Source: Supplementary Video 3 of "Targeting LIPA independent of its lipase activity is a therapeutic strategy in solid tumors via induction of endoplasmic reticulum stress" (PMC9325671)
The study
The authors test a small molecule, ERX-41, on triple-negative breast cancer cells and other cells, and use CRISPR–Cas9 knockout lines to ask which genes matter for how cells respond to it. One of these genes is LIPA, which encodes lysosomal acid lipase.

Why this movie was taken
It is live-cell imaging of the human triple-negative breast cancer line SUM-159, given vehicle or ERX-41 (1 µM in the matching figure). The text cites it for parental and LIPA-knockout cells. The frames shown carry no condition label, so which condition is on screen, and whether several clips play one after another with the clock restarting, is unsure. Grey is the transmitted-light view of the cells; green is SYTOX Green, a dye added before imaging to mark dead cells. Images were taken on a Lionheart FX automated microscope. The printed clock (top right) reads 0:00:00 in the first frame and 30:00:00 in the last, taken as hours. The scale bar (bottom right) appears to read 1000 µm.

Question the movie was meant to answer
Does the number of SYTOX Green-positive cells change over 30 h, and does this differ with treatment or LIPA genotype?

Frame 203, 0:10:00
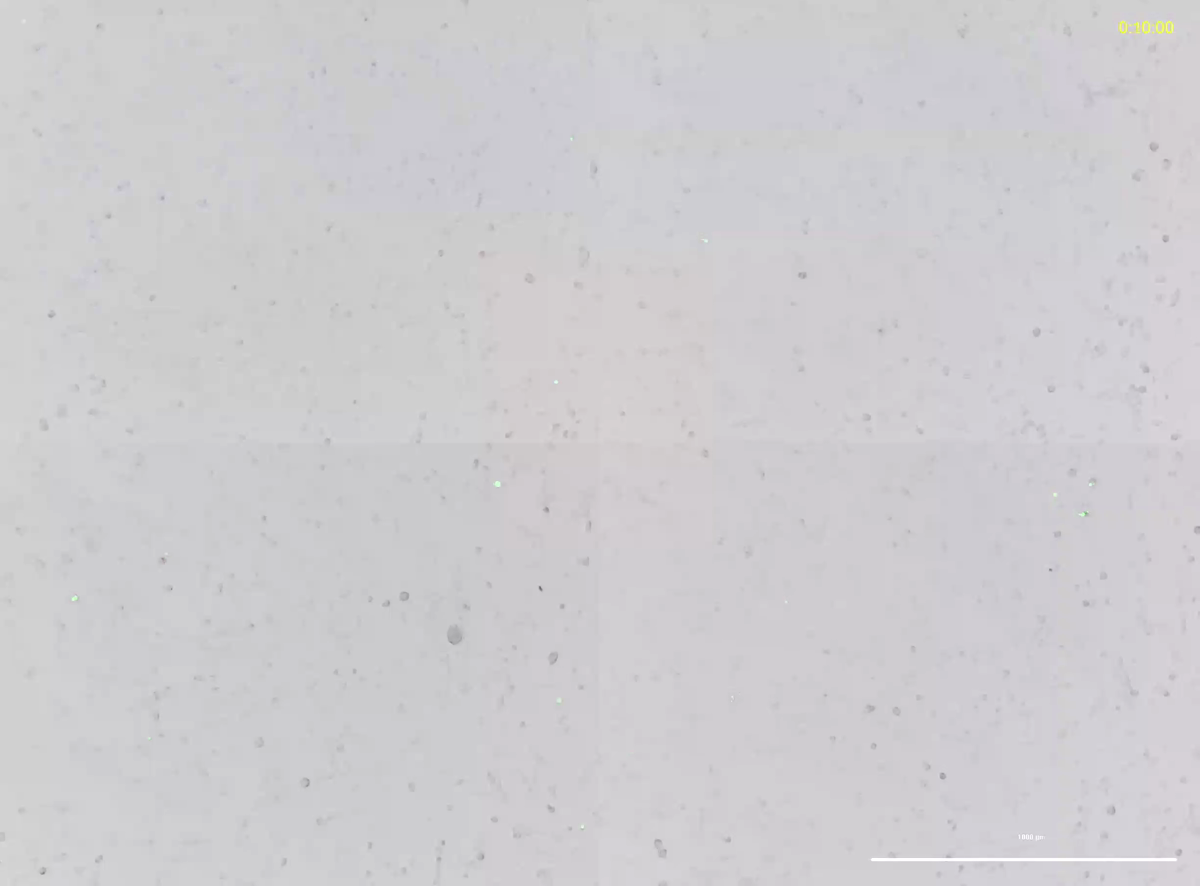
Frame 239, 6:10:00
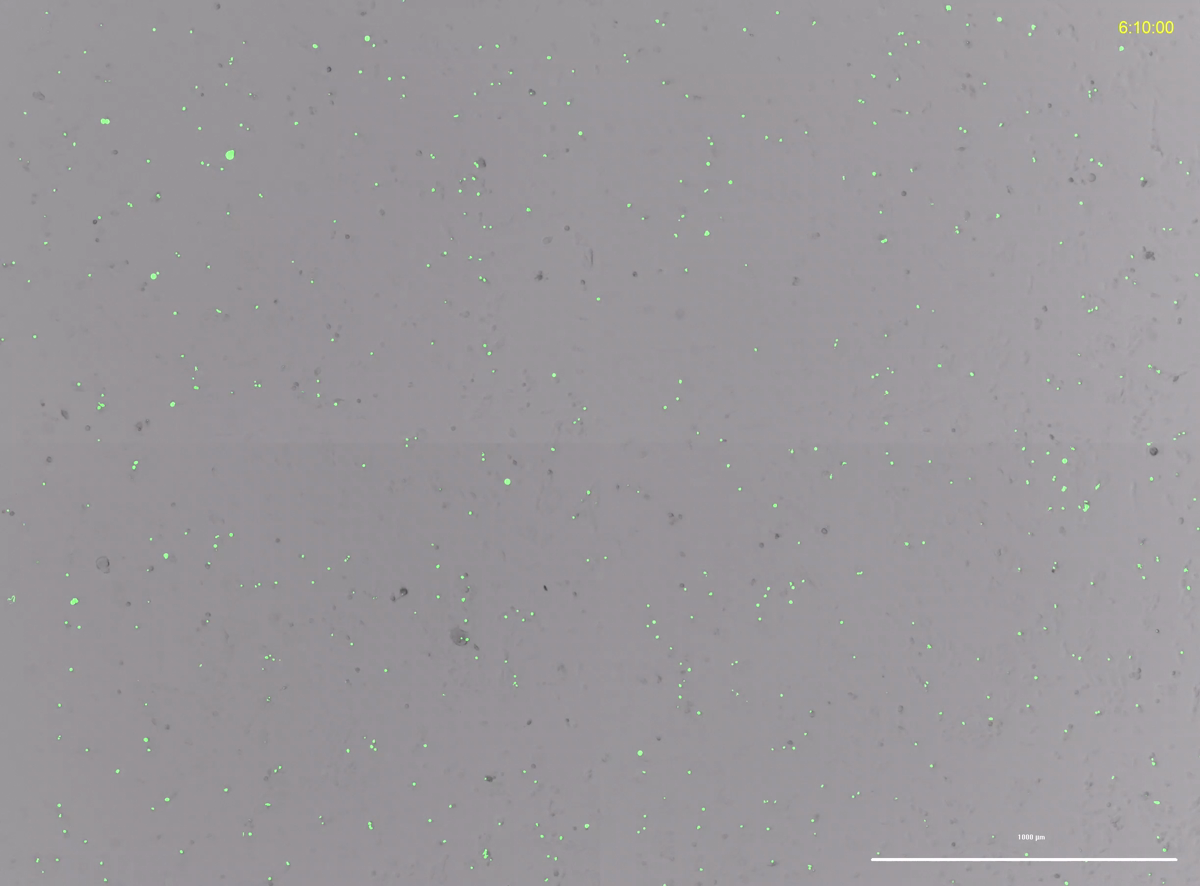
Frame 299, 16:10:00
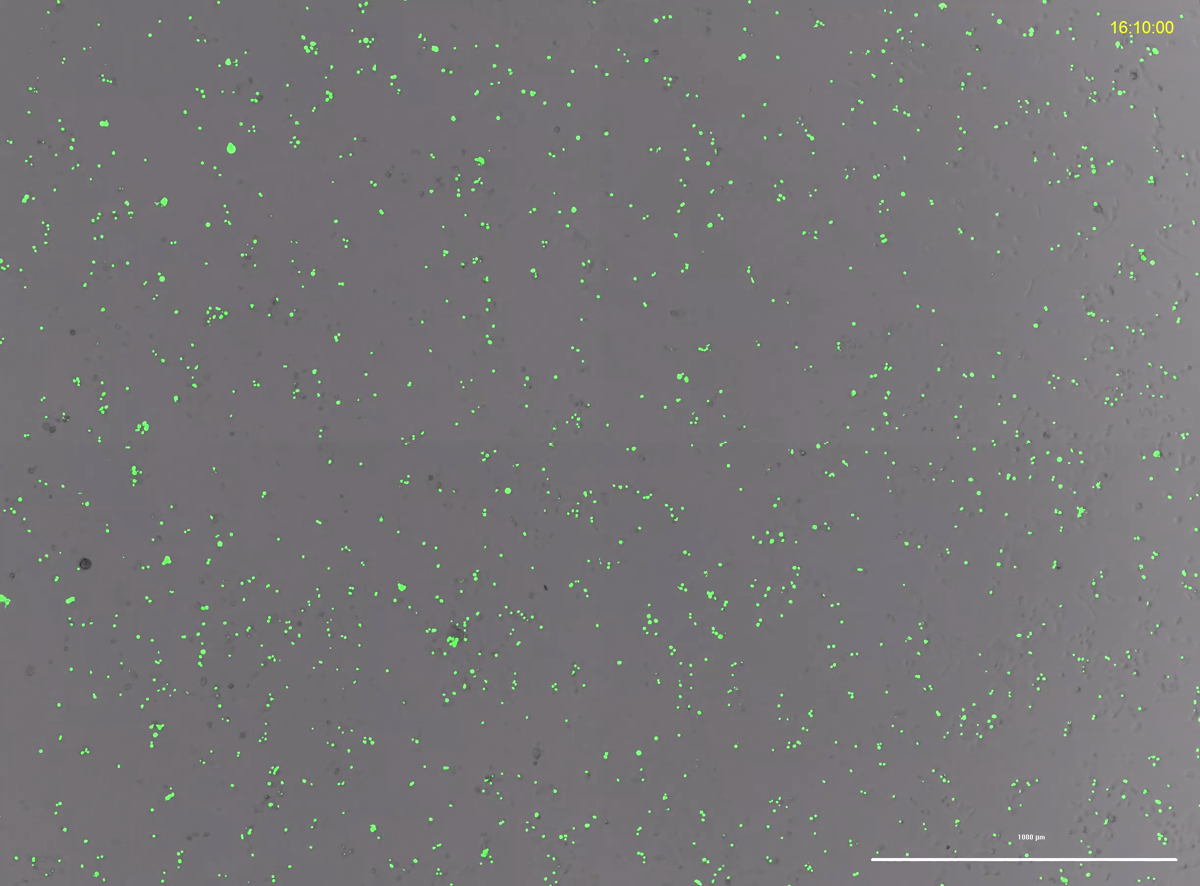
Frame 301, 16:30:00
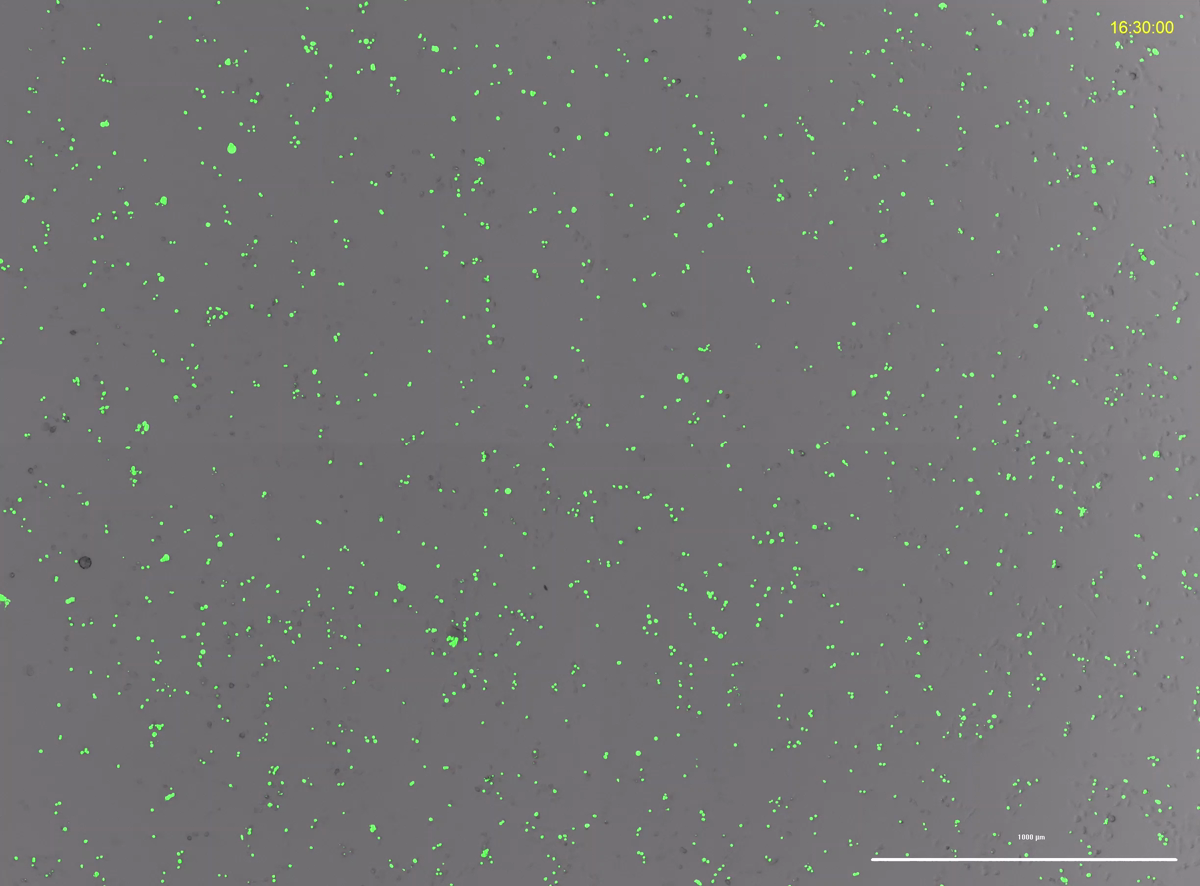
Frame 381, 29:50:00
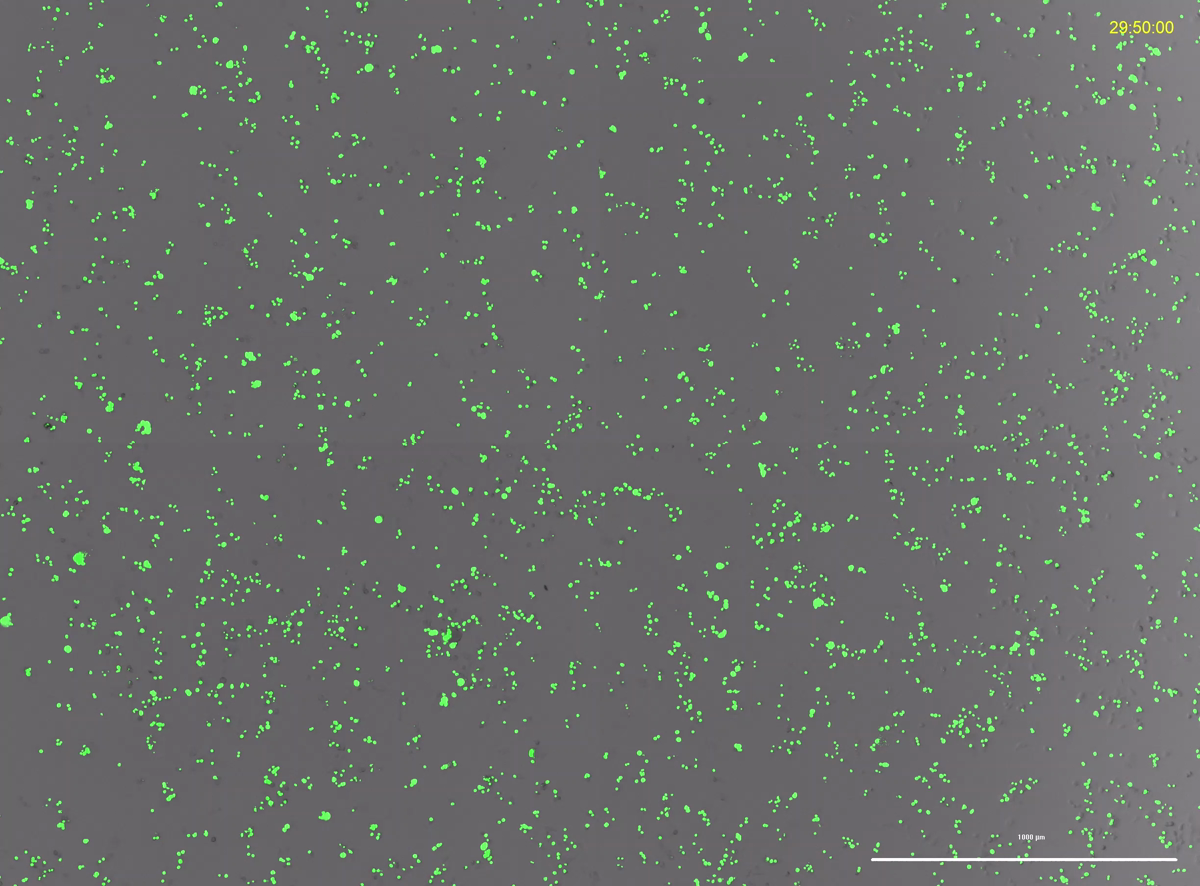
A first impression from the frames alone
Killing is biphasic: an early burst takes a minority of cells, then a near-linear tail implies a rising risk per surviving cell. By the notes' counts, about 450-480 cells rupture by about 6 h at up to 160 per hour. A steady 65-85 per hour follows until at least 2,000 are positive. A uniform population with constant risk would give a decaying rate, because survivors run out. A constant rate from a shrinking pool means each remaining cell becomes more likely to fail, or division keeps refilling the pool. The early burst, roughly a fifth of all eventual deaths, could be a distinct subset such as a cell-cycle phase, a high-LIPA group or cells with high secretory load; this is a guess. The knockout with drug shows no such burst, so the burst itself appears to depend on the deleted gene.

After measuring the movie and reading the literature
Drug kills cells in a burst, then steadily
In one drug-treated well of breast cancer cells, deaths start abruptly about 3.3 hours into the recording, run at about 1.8 times the following rate for three hours, then continue at a nearly steady pace to 30 hours; whether each survivor becomes more vulnerable cannot be settled without counting living cells.

The claim that survivors become more vulnerable needs a count of living cells, and the claim of an early-dying subset needs a marker. Neither exists here, there is one treated SUM-159 WT well, and the only other responding line, MDA-MB-231, shows no burst (0 of 1). What survives is narrower: the shape of the death curve.

Title cards confirm the conditions. In the drug clip almost nothing turns green for about 3.3 h. Counts then climb from 31 at 3.2 h to about 490 at 6.2 h and reach 2,100-2,800 by 30 h, depending on whether touching cells are split. Between 4 and 7 h 506 spots appear, against 472 between 8 and 13 h: a rate ratio of 1.79, seen in 4 of 4 quadrants (1.44-2.26).

The darkening picture does not explain this. Single spots go from nothing to green within one 20-min step, and early and late cells look alike at onset. When I pasted 472 real late spots into early frames, 79-80% were detected in the first 1.5 h and 96-98% from 3.5 h, far too small a change. The vehicle clip darkens similarly without a burst.

Evidence against a sharp burst also exists. At the strictest threshold the peak is only 138 per hour against 86-107 later. The paper's Fig. 4g, sampled every 5 h, is nearly straight and holds about 57 more dead cells per field at 5 h than I count, so dim early deaths may be missing from the movie. The burst is thus probably real, but its onset and height are uncertain.

Rising risk is inference. If the starting population was up to twice the final positives, risk per survivor rises after 8 h; at three to five times it rises weakly or not at all. In every case it falls first. Few unstained dark objects remain, hinting at few survivors, but flat cells are nearly invisible and division cannot be scored.

Neither knockout clip shows the burst. Since knockout removes nearly all drug-induced death, early and late, this does not tie LIPA to the burst in particular, and the knockout fields differ in contrast or density. Cell cycle, LIPA level and secretory load are untested.

The paper plots the overall curve but, in the passages I read, does not discuss a burst or risk per cell. Two later ERX-41 papers gave no live-imaging match. Uneven timing of drug killing is familiar, so this is a modest case. A nuclear label with the raw green channel would decide it.

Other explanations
1. Background darkening or threshold makes the burst. Against: stepwise onset in every cohort, no burst in the similarly darkening vehicle clip, and 79-98% detection of pasted spots throughout. For: long-lived early spots grow from a median area of 16 to 25.5 px between about 3 and 6 h, at threshold 60 the peak is only 138 against 86-107 per hour later, and the paper's raw counts are higher at 5 h. As whole cause 0.07; as contributor to sharpness 0.4.
2. One population, a common lag, broad continuous death times, no discrete subset. Not excluded; death-time models were not fitted because the total is unknown. 0.45.
3. Division refills the pool at constant hazard. Mitosis and total nuclei cannot be scored. The reported translation block and lower Ki67 argue against it only indirectly. 0.2.
4. Late counts inflated by fragments or blobs. Peaks (2,774) exceed components (2,127) at the end, so the late upturn is uncertain, though fragment inflation would hide rather than create the burst. 0.3 for the upturn being wholly counting.
5. Neighbour-driven late deaths. Isolated births fall to about a third of all births, which crowding alone predicts. 0.1.
6. Discrete subset (cell-cycle phase, high LIPA, secretory load). No marker. 0.12.

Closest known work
Nearest, opened: PMC9325671 (source; passages and figures). Same cells, drug and death curve at 5-h steps. What is left as new: the 20-min-resolved burst at about 3.3-6.5 h and the slower phase after it, in one well.
PMC10854701 (ERX-41, ovarian cancer; keyword search of the paper) and PMC13023744 (ERX-41, inflammatory breast cancer; keyword search): same drug and target; no match for live imaging or SYTOX.
PMC4207462 (TRAIL fractional killing from cell-to-cell variability; abstract opening only) and PMC9260713 (early committed and uncommitted subpopulations after drugs in A549; abstract opening only): same kind of question, different triggers and cells.
Lag-plus-exponential population death models and kinetic heterogeneity of fractional killing are recalled from general knowledge; searches did not return them, so they are leads only.

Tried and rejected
A check gave no output and was rerun as a check. A check (drift registration) ran out of memory; nearest-neighbour tracking without drift correction was used. Live-cell counting from transmitted light failed as a denominator: WT clips give 55-276 dark objects and KO clips 1,111-1,569, so contrast or density differ; KO is a poor optical match and WT vehicle the better control. Late track births were not read as death rates, since WT vehicle gives 626 persistent births for about 250 final spots. Background clipping as the whole cause was tested by pasting spots and rejected; a hidden dim population below the overlay's black level could not be tested. The burst being strong at every threshold was not upheld: at 60 it is weak.

